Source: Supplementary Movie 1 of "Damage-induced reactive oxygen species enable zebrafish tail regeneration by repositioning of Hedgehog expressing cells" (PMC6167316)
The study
The authors cut off the end of the tail of anaesthetised zebrafish larvae with a scalpel, removing part of the neural tube, notochord, muscle, pigment cells, blood vessels and caudal fin fold. They test what reactive oxygen species and developmental signalling pathways do in the regrowth.

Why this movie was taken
It is part of the basic description of the tissue after tail excision. One larva is shown in a single greyscale transmitted-light panel, with no fluorescent marker; no drug treatment or mutant genotype is stated. Anterior is left, dorsal up, and the cut end is at the right. The notochord runs lengthwise along the middle, enclosed in its sheath; curved lines across it are notochord cell membranes. The white arrow follows one notochord cell. Green dots are reference points added by the authors, apparently in the fin fold (the available description is cut off); red dots are a second set whose meaning is not given in the text we have. The printed clock runs from 0 to 170 min, about 0.5 min per frame. Scale bar 100 µm.

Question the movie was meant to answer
What do the notochord cells and the surrounding tissues do, if anything, in the first hours after tail excision, when, and where?

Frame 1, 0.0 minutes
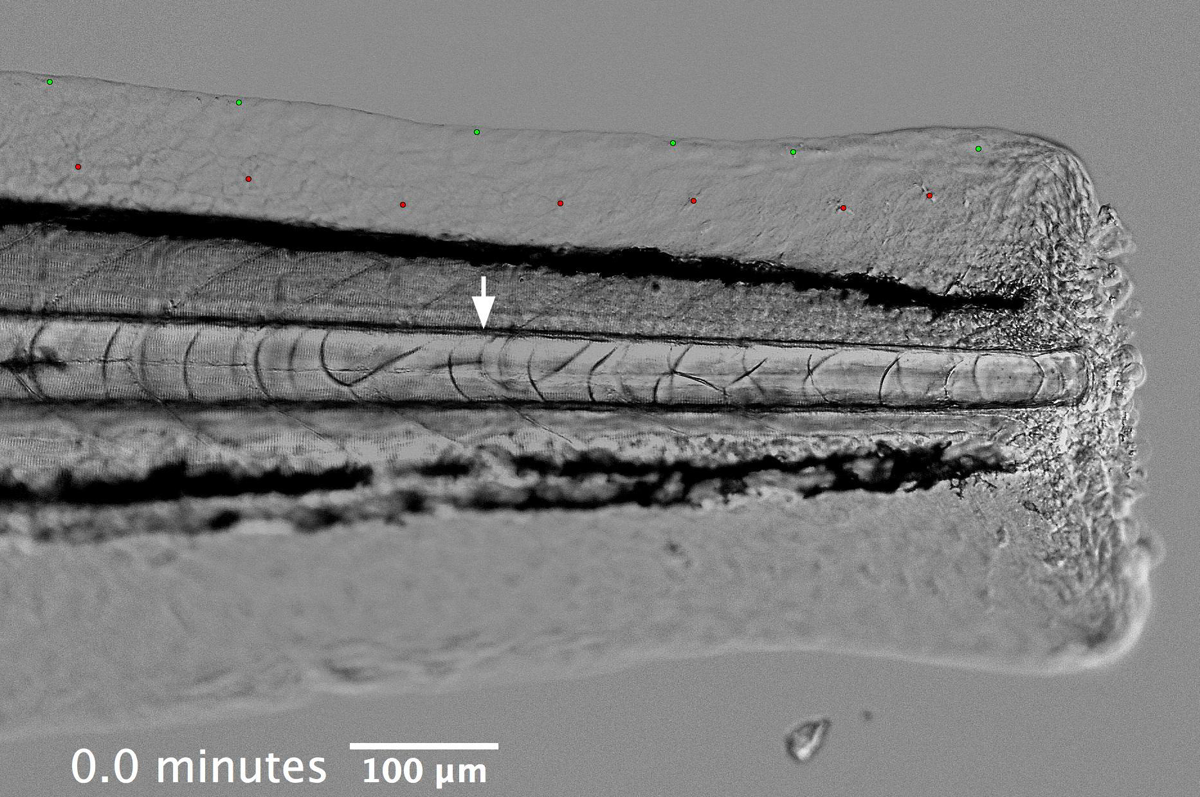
The larval tail is built around the notochord, a rod of large, fluid-filled vacuolated cells packed inside a stiff extracellular sheath. In intact larvae the swollen vacuoles raise pressure inside that sheath, which stiffens and helps elongate the axis (PMC8327291). Amputation opens the rod at its end, so the pressurised cells probably lose their posterior restraint. The movie asks whether they then move, and whether the surrounding tissues move with them or separately.

Here the notochord still fills its sheath up to the stump, where its last cells end in a blunt, rounded front and no large mass of cells protrudes beyond the cut. Further forward, thin curved membranes still partition the rod, including at the arrowed cell, so the cells away from the wound look intact and inflated. Most of these membranes bow toward the head, while only the last few at the stump bow toward the cut. The bow is a possible readout of which side of each cell is under more pressure. Striated muscle, divided by oblique myosepta, flanks the rod, with melanophores lining the muscle above and below.

The wound already differs from the rest of the tail: rounded cells or blebs line its ragged margin, and the adjoining fin fold is wrinkled, which suggests damage and perhaps early epidermal contraction, whereas the fold further forward is smooth. Clock zero may fall some minutes after the cut. One frame cannot show movement; the arrowed cell and the dots provide the baseline for it.

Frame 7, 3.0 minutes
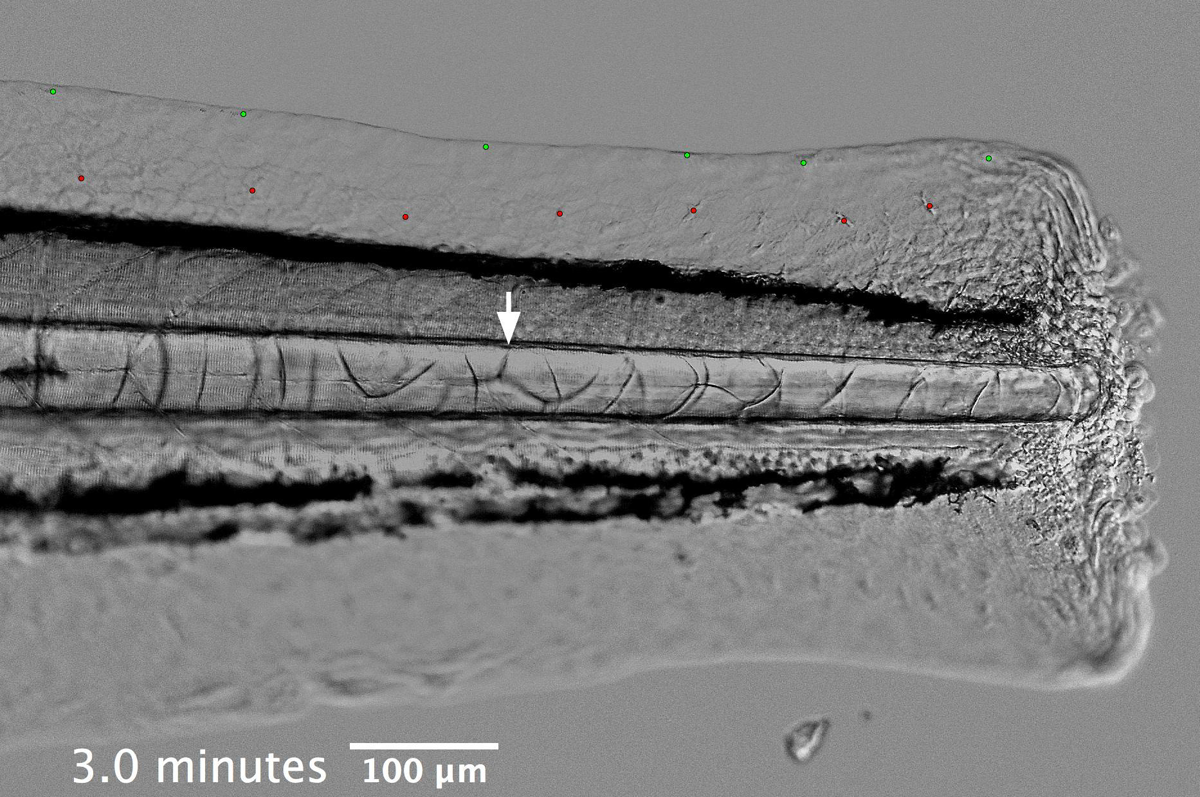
The notochord cells are already sliding toward the wound inside their sheath. The arrowed cell moves about 17 µm posteriorly in 3 minutes, and membranes along the whole visible rod, even some 600 µm from the cut, move at a similar 3.5–6 µm/min, while the flanking muscle and melanophores show almost no posterior displacement. The notochord is therefore not simply being carried by the tail; the shared ventral shift is probably drift of the specimen.

The membranes also reverse their curvature as they travel. They bow toward the head at the start, straighten by about 2–2.5 minutes, and by 3 minutes many begin to bow toward the wound, with the cell centres leading the edges held at the sheath. That suggests a growing push from the anterior side of each cell, so the vacuolated cells are probably driven passively, not crawling. Stored turgor, released through the cut end, is one likely source; contraction around the notochord is another. No clear bead of cells protrudes yet, so the last cells may be compressing or entering tissue hidden at the stump.

The outer dorsal fin fold moves posteriorly by several micrometres, more than the fold nearer the muscle, and creases deepen at the wound's dorsal corner. Epidermal contraction could cause this, separately from the notochord's faster movement.

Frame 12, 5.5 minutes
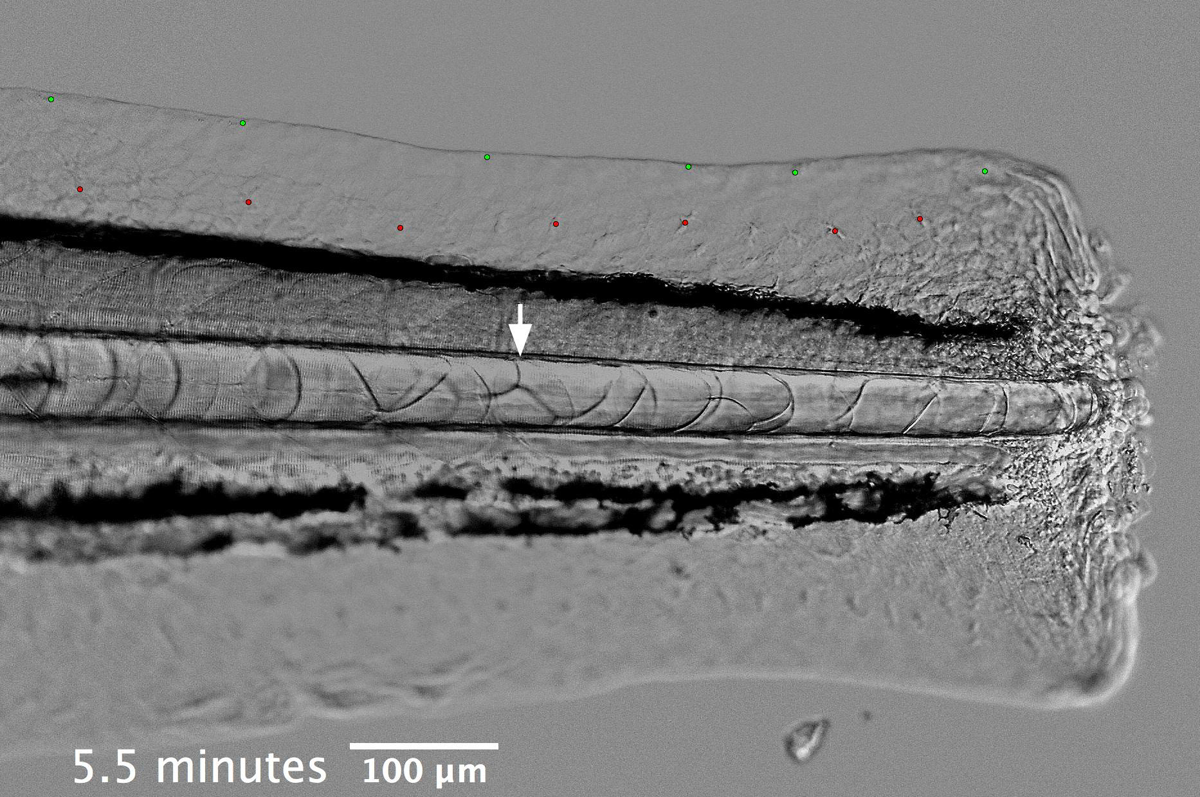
The notochord cells keep sliding toward the wound but are braking. The arrowed cell advances about 8 µm in 2.5 minutes (roughly 3 µm/min on average, down from nearly 6), and the whole visible column slows together, from about 4–5 µm/min to about 2 µm/min. The slowing fits partial release of stored turgor, or growing resistance at the stump, where the last cells still form no clear protruding bead.

The reversal of the membranes is now complete: along the forward notochord they bow clearly toward the wound, with their centres several micrometres ahead of their edges. Cells pushed from the anterior side, with drag at the sheath, would take this shape.

The surrounding tissue now moves the opposite way. The inner dorsal fin fold shifts anteriorly, by about 1 µm far from the wound and 6 µm near it, and the posterior ventral melanophores and ventral fin corner also draw forward. This graded shift suggests that the stump is shortening along its axis, which whole-larva drift would not explain. Contraction of epidermis or muscle could thus help squeeze the notochord cells backward, though these frames cannot separate that from turgor release.

The outer fold's earlier posterior movement has not continued: mid-tail it holds nearly still, and nearer the wound it moves anteriorly.

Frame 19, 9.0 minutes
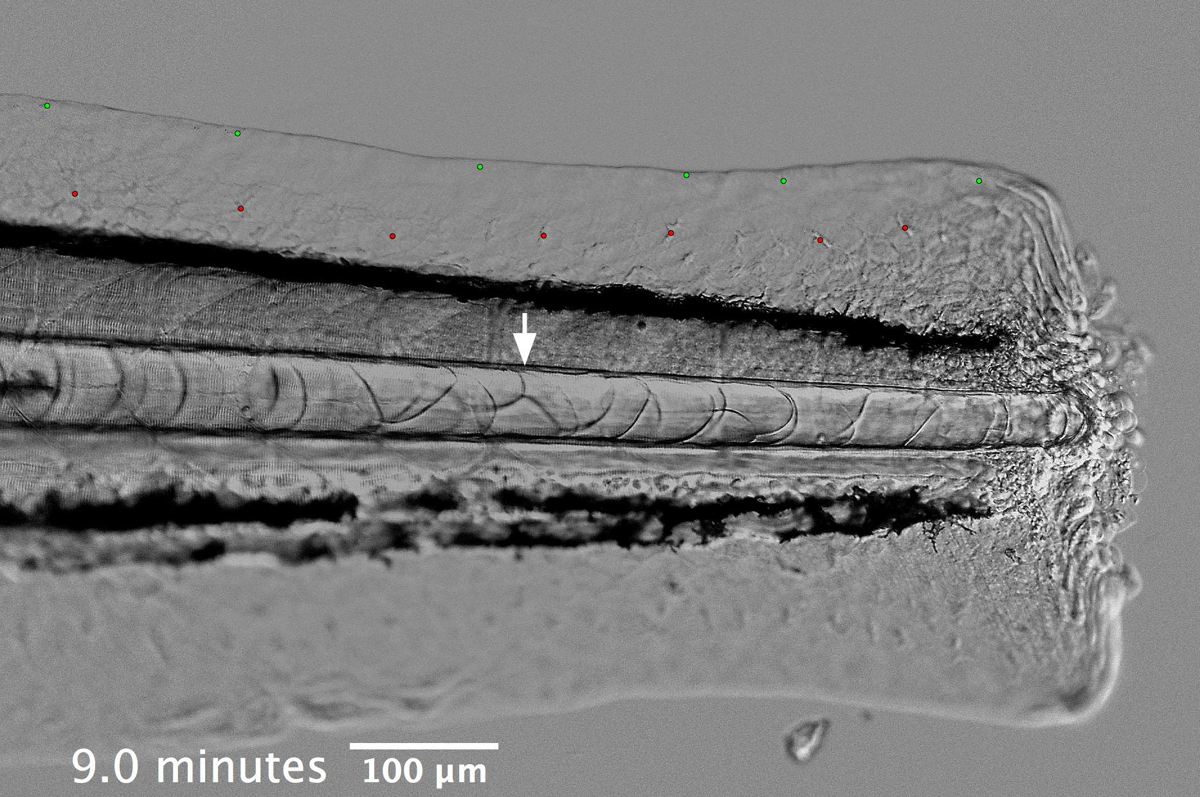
The notochord cells now barely advance in absolute terms, while the tissue around them retracts. The arrowed cell moves only about 3 µm posteriorly in 3.5 minutes (about 1 µm/min). A spot in the overlying muscle shifts about 8 µm anteriorly, so the cell still gains roughly 11 µm on the muscle. Its neighbours keep similar spacing, so the column slides nearly as a unit.

The inner fin fold again retracts in a graded way, about 4 µm far forward and 10 µm near the stump. The dorsal melanophore tip and ventral fin corner follow, while free debris outside the larva stays put, which argues against stage drift. The outer fold moves less and unevenly, 1–7 µm. Axial shortening therefore now includes muscle and probably accounts for much of the relative sliding; contraction of epidermis or muscle could drive it, with residual turgor contributing.

A rounded profile is clearer within the notochord's end, perhaps a terminal cell pressed against the stump, but no bead has clearly emerged.

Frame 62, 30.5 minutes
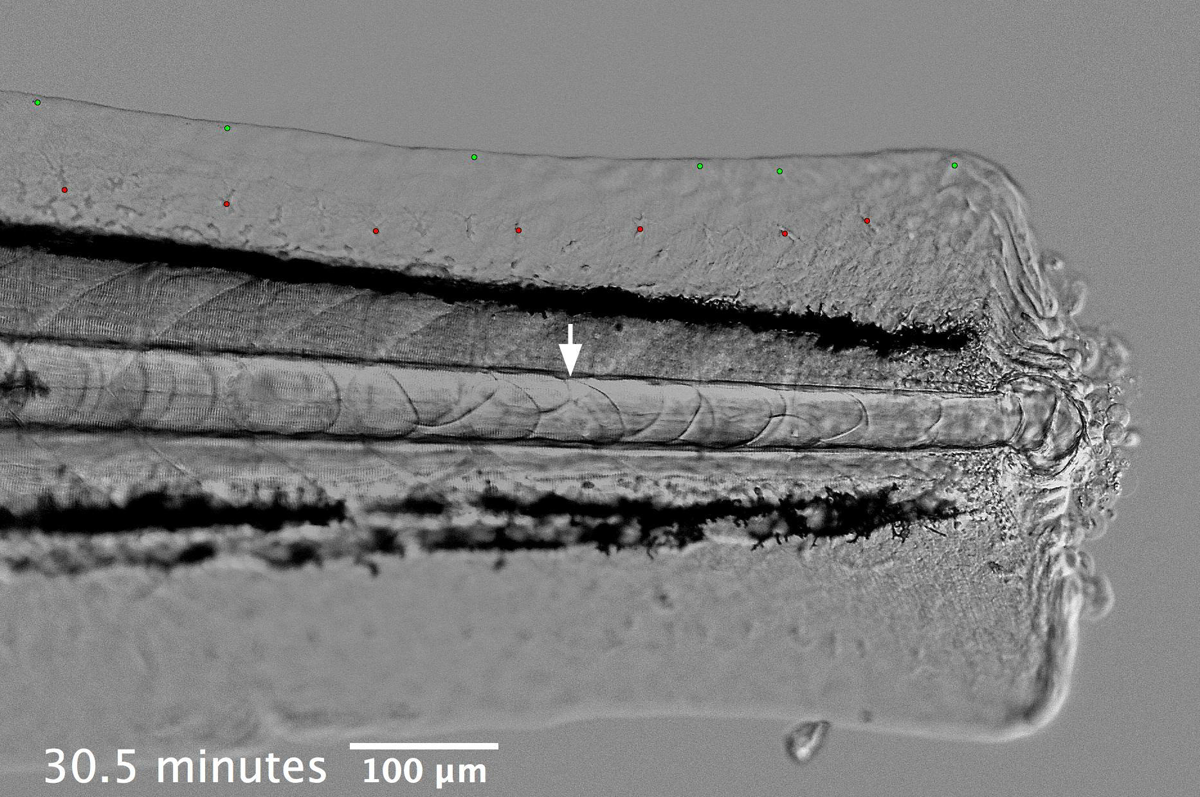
The notochord is now extruding a bead of cells from the cut end. A swelling emerges beyond the sheath at about 13–15 minutes, first on the ventral side, and by 30.5 minutes rounded profiles form a bulge clearly wider than the rod. Its posterior face hardly advances: the stump withdraws around it while arriving cells spread it sideways.

The arrowed cell gains about 31 µm, slowly until 16 minutes and then at roughly 1.5–2 µm/min. A spot in the muscle retracts about 13–15 µm, so the cell slides about 45 µm relative to muscle. The column, which had nearly stalled as a unit, restarts with a gradient: about 1 µm/min some 600 µm from the wound, but about 2.5 µm/min or more near the stump. The cells are therefore being drawn out toward the open end. Release of compressed, turgid cells could explain this.

Inner-fold retraction remains graded, from 7 µm anteriorly to 25 µm near the stump, while the outer fold moves unevenly. Sustained contraction around the wound probably shortens the tail and could squeeze the notochord backward, but epidermis and muscle remain indistinguishable as its source.

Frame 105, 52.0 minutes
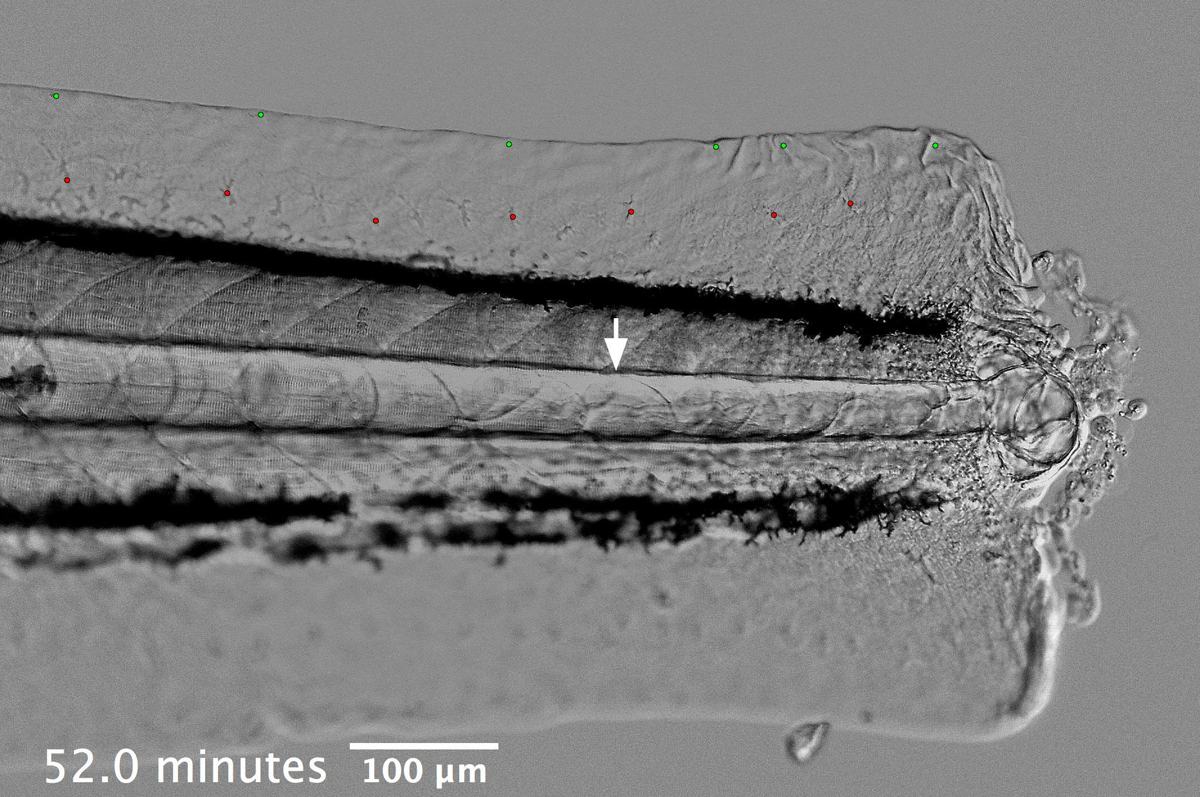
The epidermis near the dorsal fin edge now moves toward the wound over deeper tissue that stays put or retracts. Mid-tail edge marks advance about 23 µm steadily, while inner marks at the same level, apparently on branched fin mesenchymal cells, move 0–4 µm anteriorly. At the wound both layers draw back about 11–13 µm, so the edge between is compressed by roughly a tenth and buckles into creases that are clear by about 33 minutes. Axial muscle shortening alone would not move the edge posteriorly, so this favours active epidermal contraction or migration, although the actual force-generating cells are unlabelled. In the larval fin fold, an actomyosin cable forms at the wound edge within minutes and contracts the epidermis for up to an hour (PMC3527495), which would fit this timing.

The notochord keeps extruding: the arrowed cell advances about 31 µm at about 1.4–1.5 µm/min, and cells nearer the wound travel nearly 50 µm, so the column still stretches posteriorly. At any fixed distance from the wound, however, the flow is weakening, by roughly a quarter near the stump. The arrowed cell holds its pace partly because it is moving into the faster stretch. The bead widens slightly, but its posterior face recedes as the stump shortens. Both continued squeezing and the slow running-down of stored turgor fit this.

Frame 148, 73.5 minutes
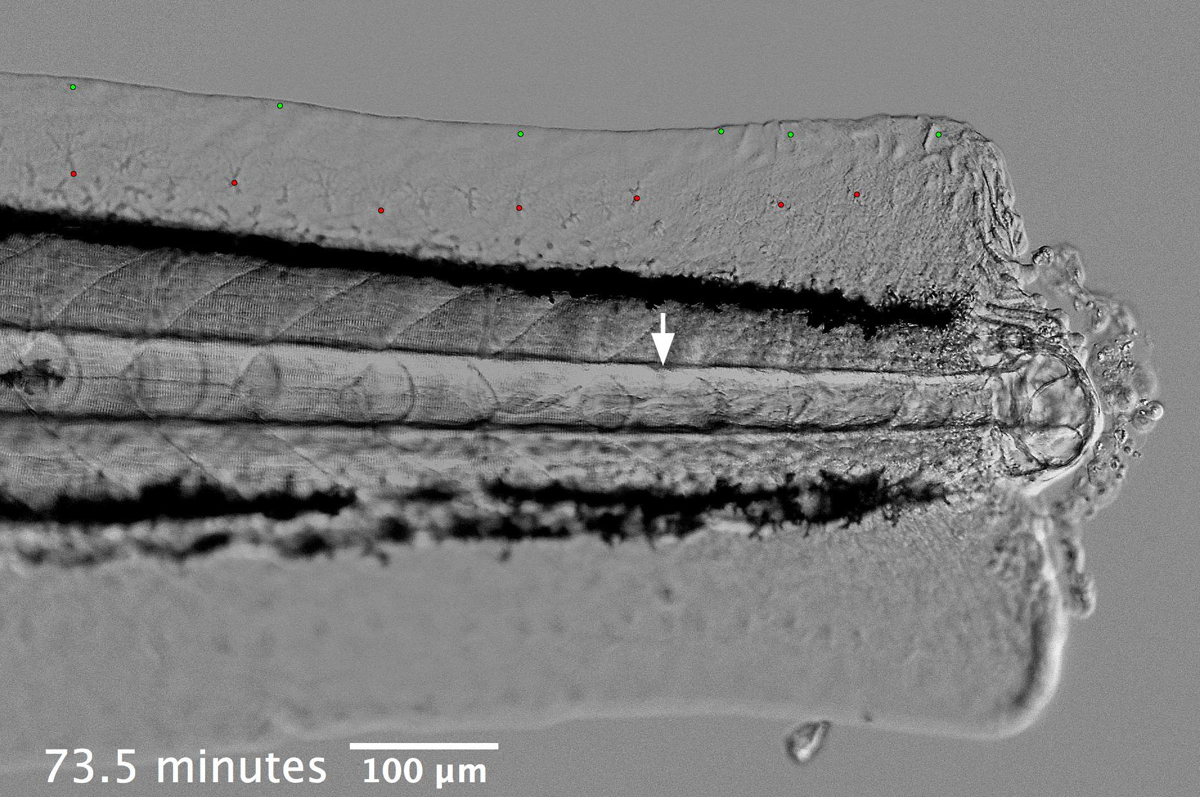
The notochord keeps extruding although the tissue around it has largely stopped shortening. The arrowed cell advances another 31 µm at the same steady 1.5 µm/min. Inner-fold marks now move about 3–5 µm posteriorly all along the tail, and nearby ventral melanophores shift similarly, a uniform displacement of the larva that replaces the earlier graded retraction. With the stump no longer withdrawing, incoming cells push the bead's rear face back by about 14 µm, roughly 10 µm beyond that shared shift.

The epidermal edge is slowing too. Relative to the inner fold, it gains about 7–8 µm far forward, roughly 3 µm mid-tail and nothing near the wound, while the dorsal creases fade. Active gathering near the wound has probably subsided, with residual pulling forward.

Extrusion therefore does not require continuing axial shortening, which weakens my earlier link between the two. Sustained tissue tension could still squeeze the rod without visible shortening; slow release of the cells' stored compression remains an alternative.

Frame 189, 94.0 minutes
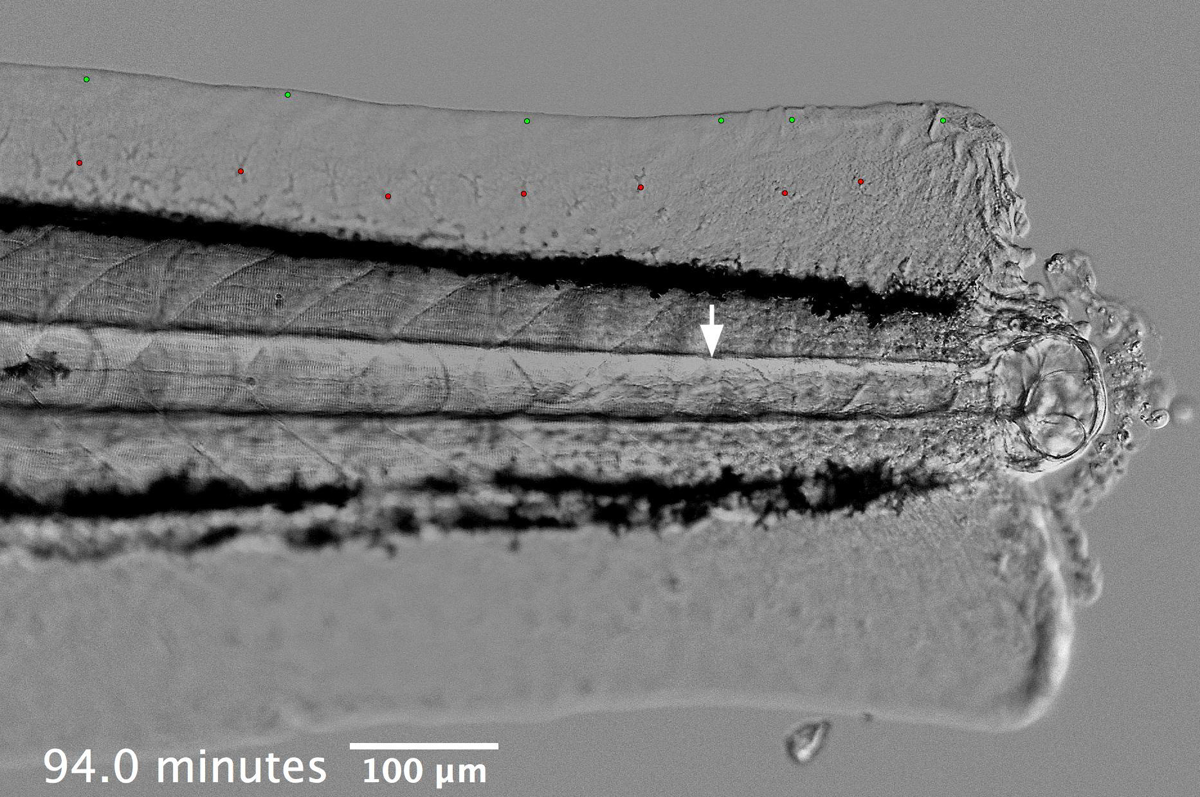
The notochord keeps feeding cells into the bead, but the bead no longer lengthens posteriorly. The arrowed cell advances about 30 µm (close to 1.5 µm/min). Its pace has held since about 30 minutes, but it has been moving into the faster part of the column near the stump; at a fixed place the flow has fallen, from about 1.5 to 1.1 µm/min mid-tail and from more than 2.5 to about 1.7 near the stump. The bead's rear face moves only about 3 µm, matching the 2–5 µm shift of the inner fold, so it makes no clear gain on the tail. Its large rounded profiles rearrange and it becomes slightly taller; on a bead this size, the incoming volume would add only a few micrometres to each dimension. Cells may also be packing together or losing vacuole fluid.

The epidermal edge continues its residual movement far forward, advancing 9 µm, about 5 µm beyond the inner fold. Closer to the wound it stays still or lags by 2–3 µm. Local epidermal movement and extrusion are therefore increasingly uncoupled, which favours persistent tension or slow relaxation of the turgid column over continued visible contraction. The greater dorsal shift of the upper tail is probably a slight roll of the larva.

